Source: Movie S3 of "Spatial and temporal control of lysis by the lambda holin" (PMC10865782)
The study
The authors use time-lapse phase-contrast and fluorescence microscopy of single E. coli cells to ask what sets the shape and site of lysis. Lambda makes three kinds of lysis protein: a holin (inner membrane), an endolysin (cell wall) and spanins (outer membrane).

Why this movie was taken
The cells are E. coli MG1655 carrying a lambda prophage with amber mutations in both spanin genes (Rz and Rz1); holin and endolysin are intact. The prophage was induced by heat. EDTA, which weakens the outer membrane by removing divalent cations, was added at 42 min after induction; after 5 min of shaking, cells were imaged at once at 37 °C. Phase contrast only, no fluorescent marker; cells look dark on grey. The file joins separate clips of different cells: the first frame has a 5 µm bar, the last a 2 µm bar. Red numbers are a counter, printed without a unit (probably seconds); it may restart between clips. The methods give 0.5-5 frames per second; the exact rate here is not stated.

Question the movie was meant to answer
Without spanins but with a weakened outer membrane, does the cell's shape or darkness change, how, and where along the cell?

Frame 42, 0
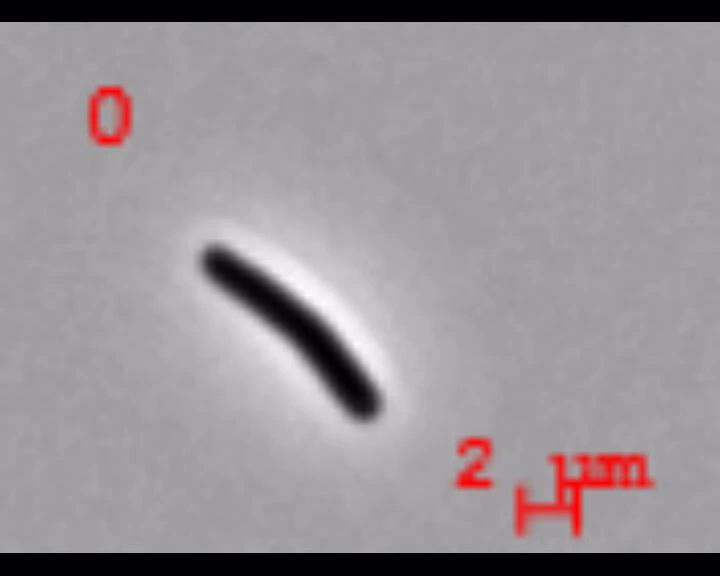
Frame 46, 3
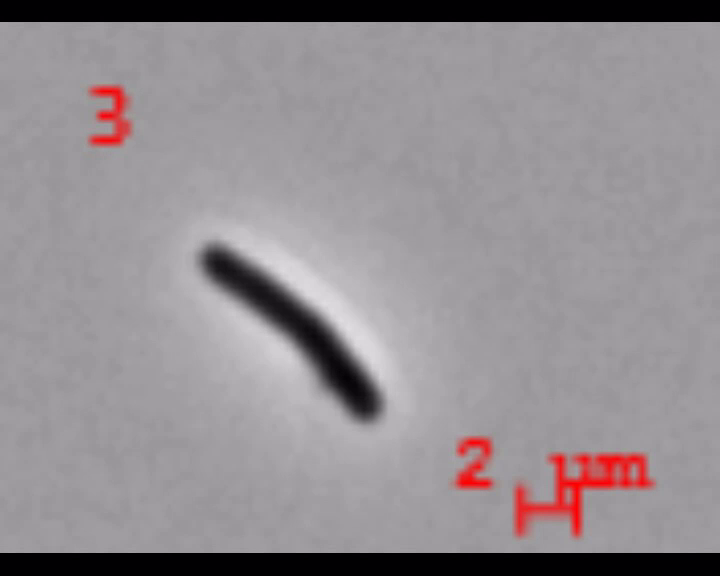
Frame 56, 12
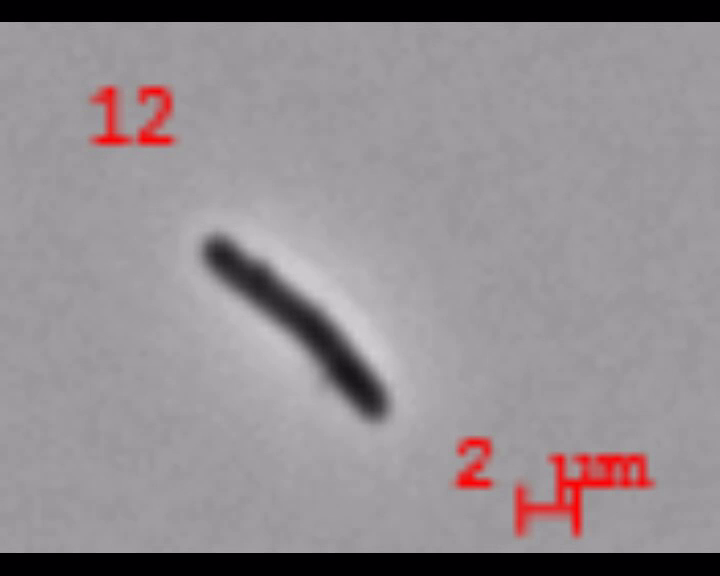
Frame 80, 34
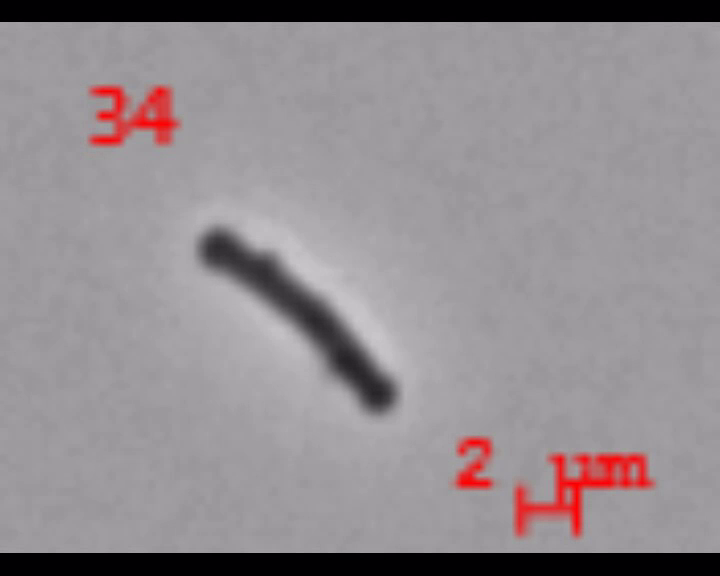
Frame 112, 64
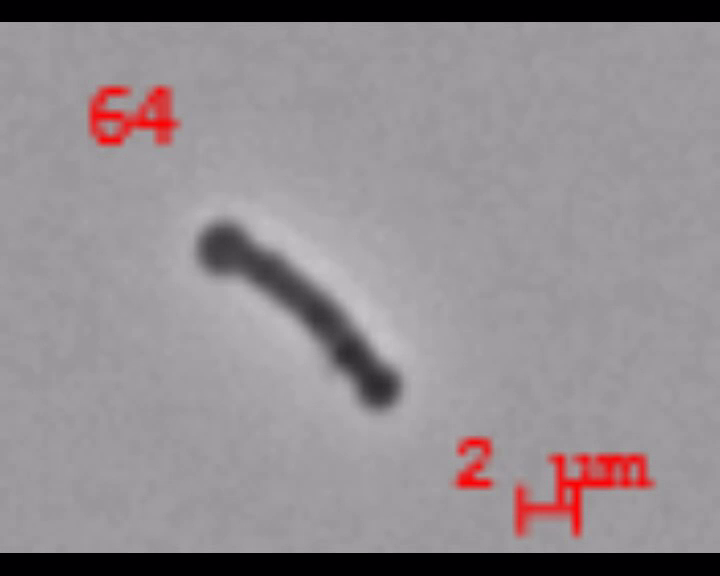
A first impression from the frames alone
An early density asymmetry along the rod marks, in advance, the pole that will balloon and burst. Seen: by clock 3-8 the half farther from the first sidewall swelling pales more than the other half, while both poles still look normal. That paler half forms the second shoulder (clock 8-12), the first polar knob (from about clock 23), the large sphere and the burst at 188-189. The far half stays darker throughout. Inference: the lysis pole may be set about 20 units before any polar shape change, for example by an uneven first inner-membrane hole or outer-membrane leak. Diffusible cytoplasm should even out along 8 µm within seconds to tens of seconds, so a lasting gradient needs a steady local sink, slow-moving material or a tilted cell. This is one cell, and the first frame is close to full black.

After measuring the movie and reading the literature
Paler half not shown to foretell burst
In one dying bacterium the end that later bursts looks slightly paler early on, but the difference is partly present in the first, nearly black frame, and across the six cells checked the paler half does not consistently mark the end that swells or bursts.

The prediction is not supported: of six cells with a pole event, the paler half is the event end clearly in one (the cell that prompted the idea) and weakly in two; one is opposite, one split, one tied. For EDTA-treated cells that bleb and burst it is one for and one against. Tilt, true phase and hole position cannot be tested on these files.

The cell in clip 2 is a spanin-less lambda lysogen with a weakened outer membrane. It fades, swells at both poles and bursts at the larger, upper-left sphere (frame 249). The contrast the first reader saw is real: by frame 48 the upper-left half is about 10% less dark, or 6% without the lower-right sidewall swelling, against 0.4% scatter.

Three measurements weaken the claim that this is an early local change. The first frame is nearly black and unequally so: 11% of lower-right pixels but 0.4% of upper-left lie at 5/255 or below. The halo is already weaker beside the upper-left half there (0.83) and evens out with time. Once the cell is clear of the floor, from frame 46, both halves lose almost the same share: 0.885 and 0.895 kept by frame 52 on a linear scale, 0.753 and 0.731 on a log scale. The sign depends on the scale chosen. The first clear deformation also lies in the darker half, growing at frames 44-46, whereas the upper-left shoulder follows after frame 50. If blebs mark holes, as the paper argues, the first hole would be on the other side.

Some results go against my reading. The linear ratio does fall by 0.037 in the first ten frames. Simulated clipping at zero recovers little of this (0.940-0.944 predicted, 0.973 seen); a floor near 5 grey levels recovers most (0.967-0.969). The lower-right end also keeps more log contrast early, though the floor inflates that. A few percent of real differential loss is therefore not excluded. Later, after about frame 100, the burst end pales relatively (0.96 to 0.89), but its sphere is then obvious.

My inference, at about 0.65, is a fixed difference in optical thickness or focus unmasked by a cell-wide fade; the cause is untested. The source paper shows what appears to be this cell in Fig 3B and reports the blebs, not the half-cell contrast. Its advance marker of the lysis site is the holin raft, right in 30 of 46 cells. I would not pursue the pale half from this movie.

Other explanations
(a) An early local leak or hole in the UL half sets the burst pole: about 0.07. For: UL bursts, and the linear ratio falls early, not fully explained by a hard floor. Against: near-equal loss from frame 46; first swelling at the other end; clip 1 opposite.
(b) Tilt or focus gradient as the sole cause: about 0.15. For: single plane shown, asymmetry from the first frame. Against: no blur difference measured; untestable here.
(c) Dense material skewed to LR: about 0.08. For: a dark spot persists near the LR neck to frame 249. Against: no marker.
(d) A few percent real early differential loss, unrelated to which pole bursts: about 0.05. For: the linear fall. Against: sign reverses on a log scale.
Whichever holds, both poles formed spheres, so a match in one cell is near a coin toss.

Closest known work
Nearest, opened: PMC10865782 (the source). Same cells and movie; holin rafts correlate with the later lysis site. Different: marker is fluorescent holin, not phase density. Also opened in passages: PMC8289217 (T4/T7 lysis of E. coli, 62% of T4 events polar; no advance density marker in the passages read) and PMC8372035 (beta-lactam bulging and lysis, modelled turgor fall over about 100 s; no predictive half-cell asymmetry in the passages read). Not opened, abstract only: PMC11205073 (nucleoid has lower refractive index than cytoplasm). Six searches listed nothing on a phase gradient foretelling the burst pole. Left as new: nothing established; only an untested idea from one cell.

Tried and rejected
Half-rod depth on a curved midline with and without the LR swelling; width and halo proxies; linear and log scales; retention by decile; floor count; floor simulation, which weakened a pure hard-clipping account; repeated-frame and background check; the half-ratio in clip 1, S1, S4, S5, S8. Positive check: the measure finds the collapse of the bursting end in clip 1 (first decile 121 to 42). The first width measure saturated at 45 px for late spheres and was not used there. My first count called S8 an opposite, missed S1 clip 2 as a weak match, and treated repeated S1 frames as separate; corrected here.

